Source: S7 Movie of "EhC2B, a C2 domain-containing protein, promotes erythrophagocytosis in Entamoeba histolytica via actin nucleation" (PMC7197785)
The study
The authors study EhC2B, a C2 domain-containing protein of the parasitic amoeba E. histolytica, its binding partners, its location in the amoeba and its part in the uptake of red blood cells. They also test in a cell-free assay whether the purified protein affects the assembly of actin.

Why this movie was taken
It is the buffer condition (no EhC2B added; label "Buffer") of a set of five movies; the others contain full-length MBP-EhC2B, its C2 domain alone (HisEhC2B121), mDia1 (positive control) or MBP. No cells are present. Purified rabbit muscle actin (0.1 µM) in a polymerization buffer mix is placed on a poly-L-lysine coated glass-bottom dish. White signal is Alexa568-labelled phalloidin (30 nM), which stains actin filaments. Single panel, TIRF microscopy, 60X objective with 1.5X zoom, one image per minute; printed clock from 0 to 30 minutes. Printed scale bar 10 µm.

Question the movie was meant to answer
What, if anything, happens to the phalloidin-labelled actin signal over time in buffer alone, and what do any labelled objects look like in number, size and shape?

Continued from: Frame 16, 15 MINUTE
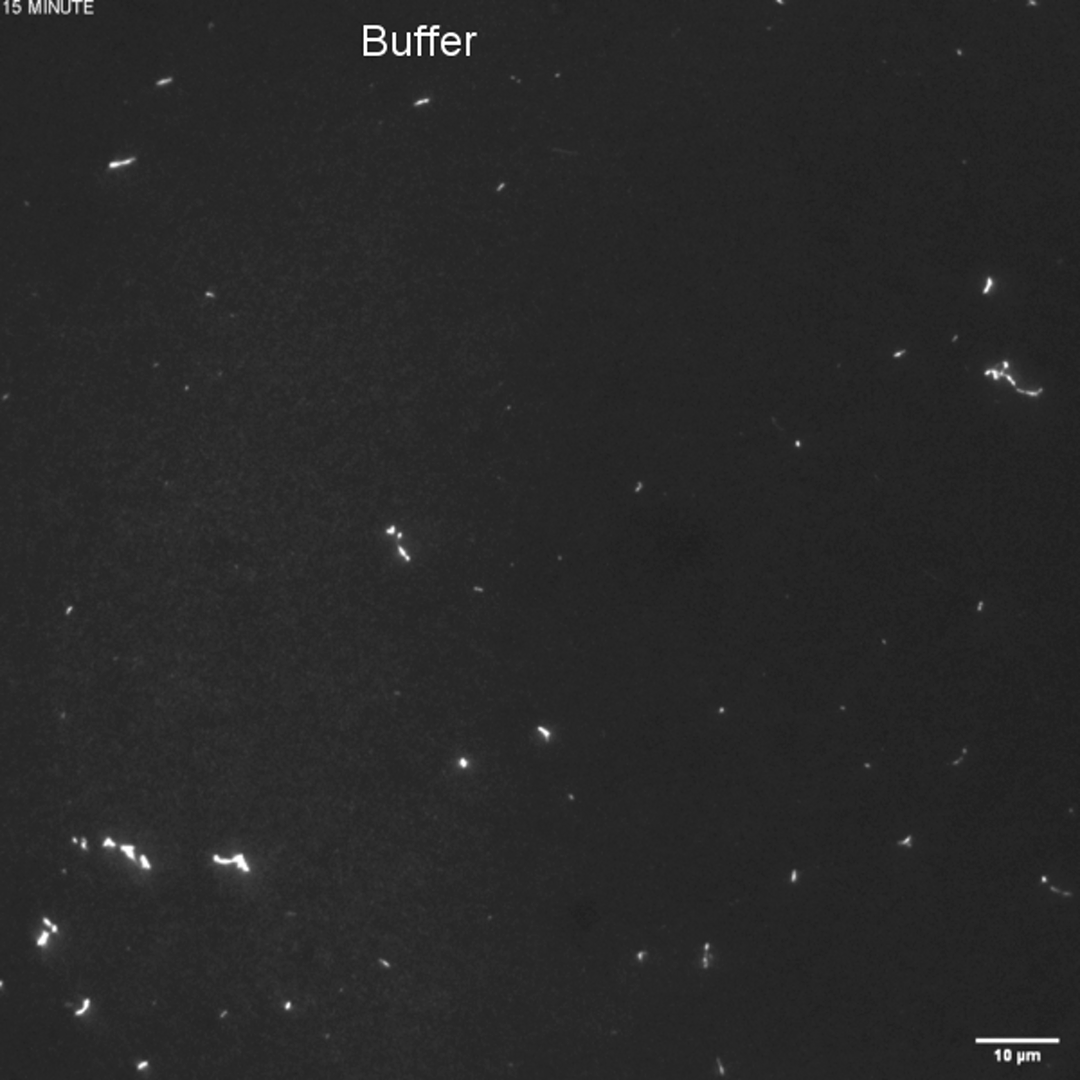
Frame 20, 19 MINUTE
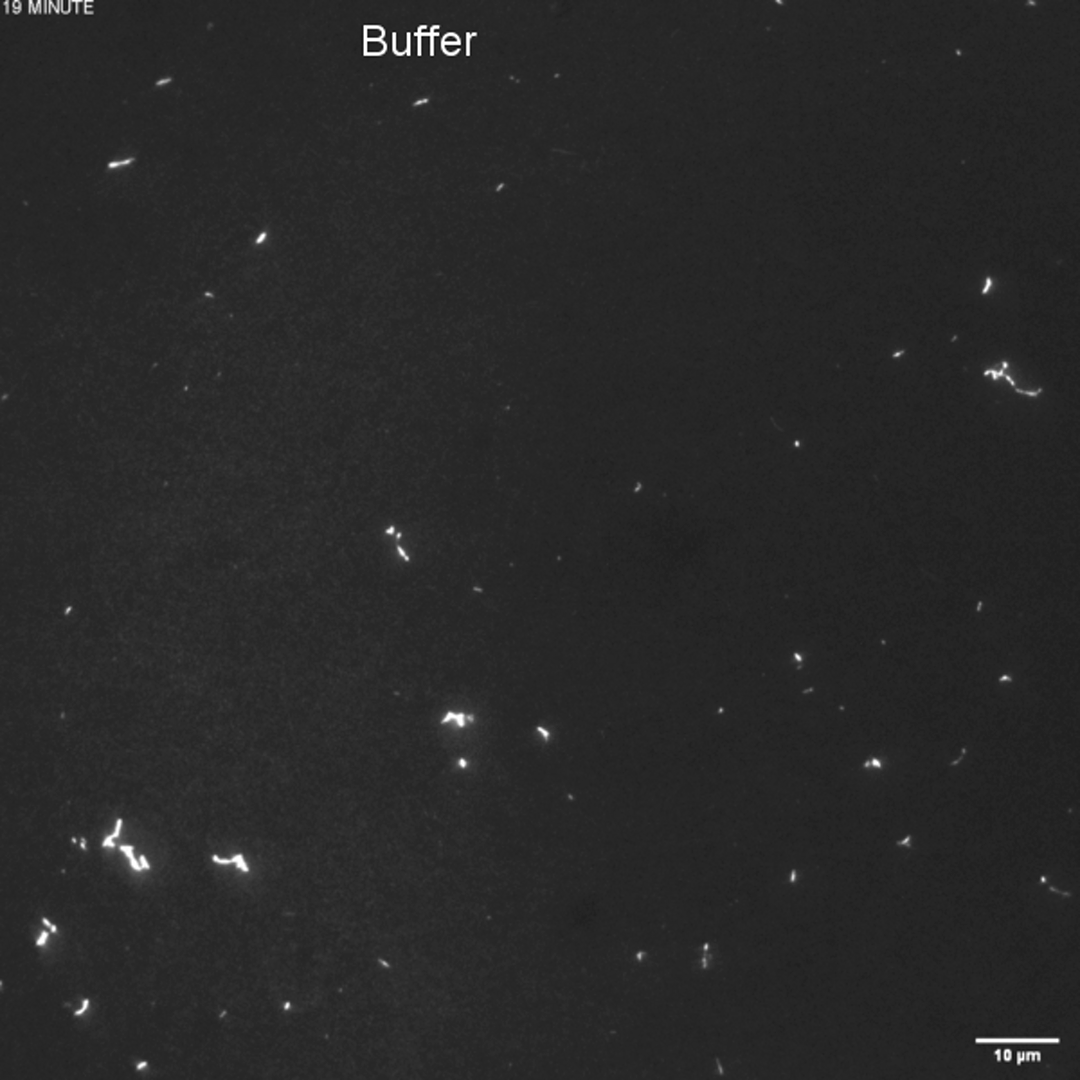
Actin already on the glass is now gaining material in whole pieces, while preformed assemblies also land on bare surface. The row of three clumps gains a rod of 1.5-2 µm against its middle part by 17 minutes, then one of roughly 2.5 µm on its left part by 18. Neither lengthens afterwards, and both appear too fast for subunit addition at 0.1 µM. The second rod is joined to the clump at 18 minutes only by a thin neck, which brightens almost twofold by 19: its far end is held first and the rest comes down to the glass later.

A bright piece also joins a faint older speck on the right, and the dark gap between them fills over the next minute. A faint extension appears under a speck that landed a minute earlier. Four such joinings among about nine arrivals exceed what random landing on so sparse a surface would give, about half an event. F-actin therefore probably sticks or anneals to itself, or loose parts of assemblies already held there settle into the TIRF layer; the filling of the neck and gap shows that settling at least contributes.

Elsewhere, an irregular cluster about 3.5 µm across, rods and several specks land, all at 17 or 18 minutes. These bursty arrivals, no fewer than in the previous four minutes, weaken my earlier suggestion of steady depletion. Other bound actin neither lengthens nor shortens.

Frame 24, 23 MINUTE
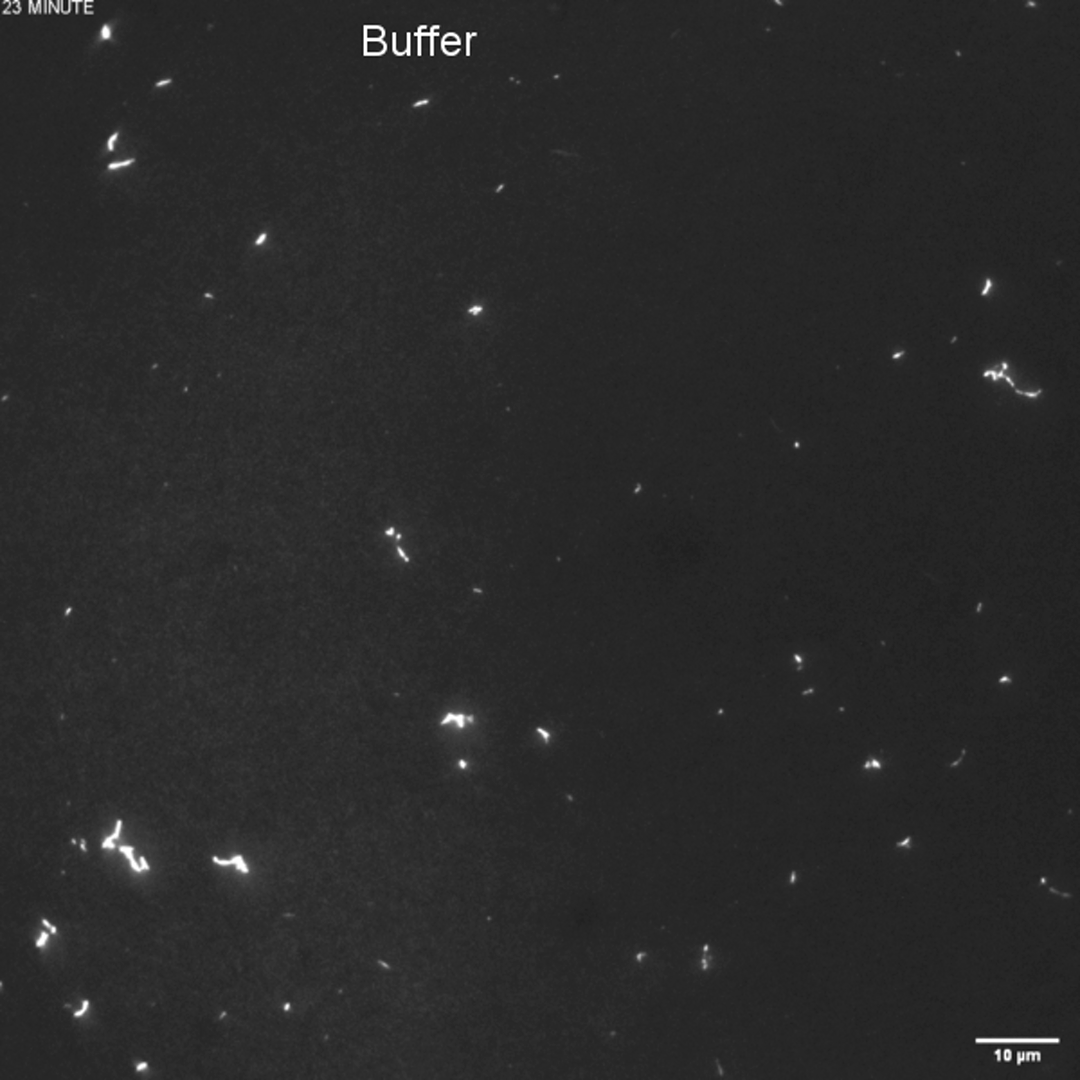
Preassembled actin is still being captured, but only three clear arrivals occur in four minutes. Two compact, strongly phalloidin-labelled clumps, each 1-2 µm across, land by 20 minutes, and a curved rod about 2 µm long appears at 22. All three arrive in one step and then keep their shape. With landings this bursty, three against about nine before is weak evidence of depletion.

The curved rod settles near an older rod, leaving a gap of roughly 1 µm. The two could share an unseen filament, but a chance landing is plausible and the pair does not close up, so this is not another clear joining.

The older rod is informative: even the slow elongation I estimated earlier would have added about 0.8 µm in four minutes, yet its length is unchanged. Free actin is therefore probably near or below the critical concentration, or surface binding and bundling hinder the filament ends.

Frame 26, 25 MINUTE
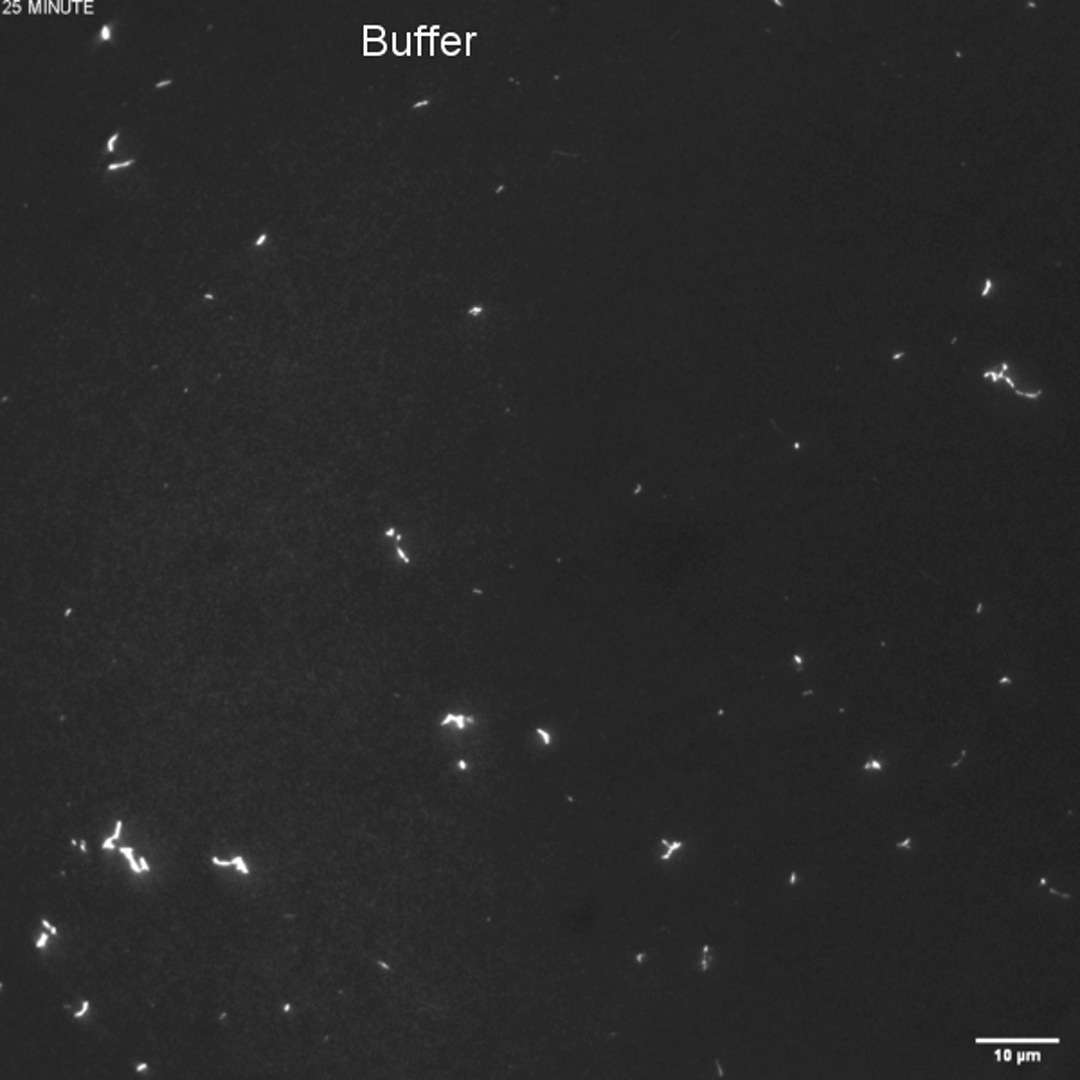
Buffer alone still delivers ready-made F-actin clusters this late: one Y-shaped assembly nearly 3 µm across lands on bare glass by 24 minutes and keeps its outline at 25. Its arms, each roughly 1 µm or a little longer, appear together, so they did not grow out from a filament on the surface. They are probably short rods or bundles that crossed or stuck together in solution. With no Arp2/3 complex added, the Y shape cannot by itself be read as nucleated branching.

The bright rod that landed near the middle of the field at 15 minutes becomes longer and bent by 24 minutes, from just under 2 to just over 2 µm, as its lower end gains phalloidin signal, and it holds that form at 25. A loose end settling into the TIRF layer is a likely cause, though a small captured piece would look the same.

Other bound actin does not lengthen. Between 24 and 25 minutes many rods lying across the field lose about 30% of their signal along their whole length, while those lying nearly at right angles hardly change or brighten, and no ends retract. Neither bleaching nor disassembly would select by direction; a change in the polarization of the excitation light probably did. If so, the dyes are aligned with the rods, as expected for phalloidin on ordered F-actin but not on amorphous aggregates.

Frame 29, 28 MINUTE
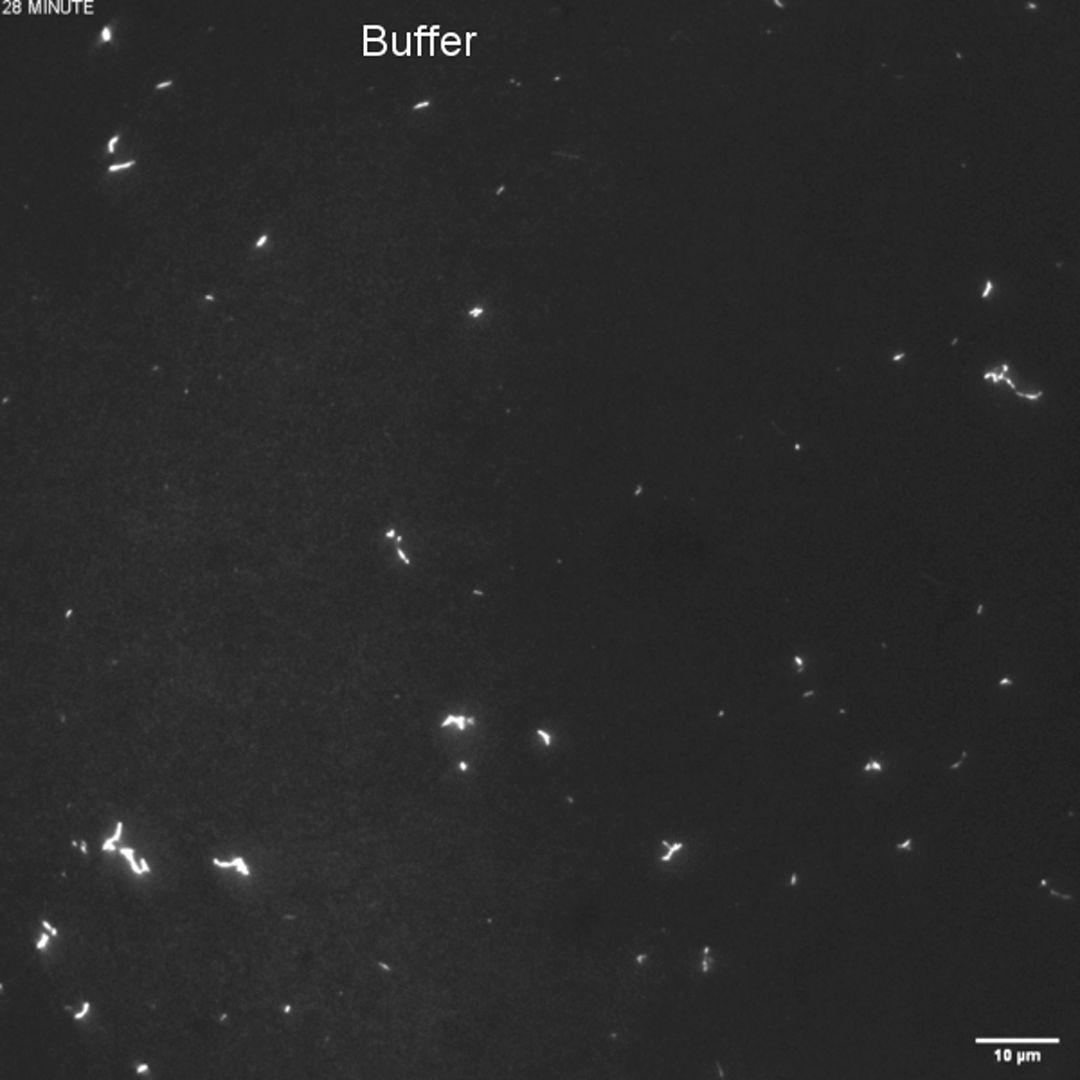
Surface-bound actin is now almost static: no large new assembly lands in three minutes, and only a few specks and a faint streak appear, close to the limit of detection. As arrivals have come in bursts, this lull suggests that fewer assemblies able to land remain in solution, but does not prove it.

The crosswise rods that had dimmed together by 25 minutes brighten again by 28, typically by about a third, without lengthening, while those at right angles change little. A recovery cannot come from bleaching, so the earlier fall was in the illumination and not in the actin. The faint rods and the faint extension under the bright speck at right become easier to see for the same reason; neither is newly formed.

The rods, the three-part bundle cluster and the Y-shaped assembly all keep their outlines, so F-actin neither elongates nor disassembles measurably here.

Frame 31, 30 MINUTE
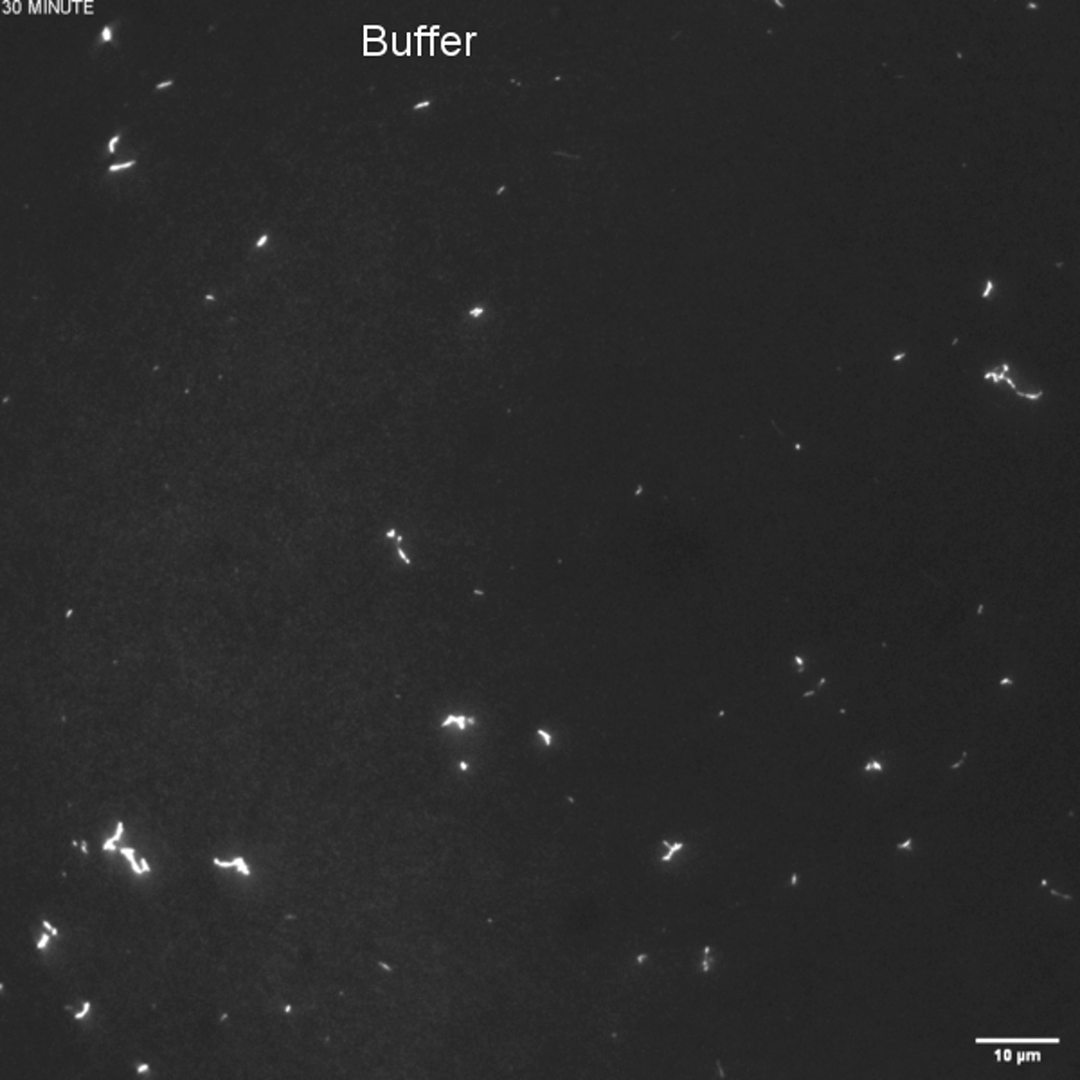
Surface-bound actin makes one more stepwise gain and is otherwise static. Close to the upper end of the short dim rod below the bright speck at right, a faint, unevenly labelled piece a little over 1 µm long appears by 29 minutes and is unchanged at 30. The two together span about 3 µm, but the piece lies at a steep angle to the rod with a narrow dark gap between them. It is far too long for a minute of subunit addition at 0.1 µM, and the angle and gap argue against simple end-to-end annealing. A filament fragment was probably captured there, or a loose part joined to the rod dropped partly into the TIRF layer.

No large assembly lands, and the other rods and clusters neither lengthen nor shrink. Buffer alone thus ends with about seventy to eighty sparse F-actin objects, from specks and 1-3 µm rods to a few clusters several micrometres across, gathered mainly by capture and stepwise joining. An actin-assembly effect of EhC2B would have to exceed this baseline, most convincingly as steady filament elongation or many more filaments.

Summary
Purified actin at 0.1 µM, near the known barbed-end critical concentration (PMC4375888), should nucleate and elongate slowly. Phalloidin reports F-actin but also stabilizes it, and poly-L-lysine holds it on the glass. At 0 minutes, phalloidin marks only about two dozen specks and a few very faint filaments. Arrivals are most frequent in the first four minutes; by 5 minutes, rods 1-2 µm long have appeared, most at full length when first seen. From 6 to 15 minutes fewer assemblies arrive, but they include irregular clusters and broken lines of bright pieces about 4-8 µm long. From 7 minutes some bound assemblies gain signal or whole pieces in single steps, most clearly at 17-18 minutes. Arrivals become sparse after 20 minutes; a Y-shaped assembly lands by 24, and a piece appears beside a dim rod by 29. Bound rods neither lengthen steadily nor shorten from their ends. Actin therefore probably assembles or clumps in solution, or comes as fragments in the stock, and is then captured. Gradual dimming without shortening fits bleaching, but the sudden dimming at 25 minutes depends on rod direction and reverses by 28, so it probably comes from the illumination.

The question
In buffer alone, labelled actin increases from about two dozen mostly faint specks to some seventy to eighty objects, most of them clearer. These are specks, 1-3 µm rods and a few irregular clusters several micrometres across. They remain sparse, and no filament network forms. Comparing 0, 5 and 15 minutes shows the gain, most of it in the first 7 minutes; 23 and 30 minutes show that most objects persist unchanged. The study's mDia1 movie, counted the same way, has several times more objects by 3 minutes and far more by 30, so the assay can register strong assembly. The movie answers the descriptive question clearly for this one field. It answers only partly how the objects form, because TIRF misses assembly in solution and one image per minute hides landing. It shows nothing about EhC2B by itself, but means that clumps or rising counts alone would not prove its activity.

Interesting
1. F-actin on the glass gains whole pieces, most clearly in the lower-left cluster at 17-18 minutes. This could be annealing, sticking or loose parts settling. The steps are certain. Settling contributes, because a dark stretch inside the looping cluster fills by 12 minutes and a thin neck fills by 19; whether capture also occurs is less certain. Imaging every second, with two actin stocks labelled in different dyes and mixed, would distinguish them.

2. The larger clusters arrive after the first small rods. Assemblies may coalesce in solution, or large stock aggregates may diffuse slowly. I am moderately sure of the order, since counts are low and from one field. Clarifying the stock by ultracentrifugation, then sampling the solution over time, would test this; replacing poly-L-lysine, a known bundling agent (PMC3506534), with a neutral tethering surface would test its role.

3. Bound rods stay the same length, within about 0.2 µm, for more than 20 minutes. Any steady growth is therefore near or below 0.01-0.02 µm per minute, about a tenth of the 0.2 µm expected if phalloidin stopped all subunit loss. Free actin may be near or below the critical concentration, or surface binding may block the ends. Directly labelled actin at several concentrations, without phalloidin and on a weaker tether, would separate these explanations.

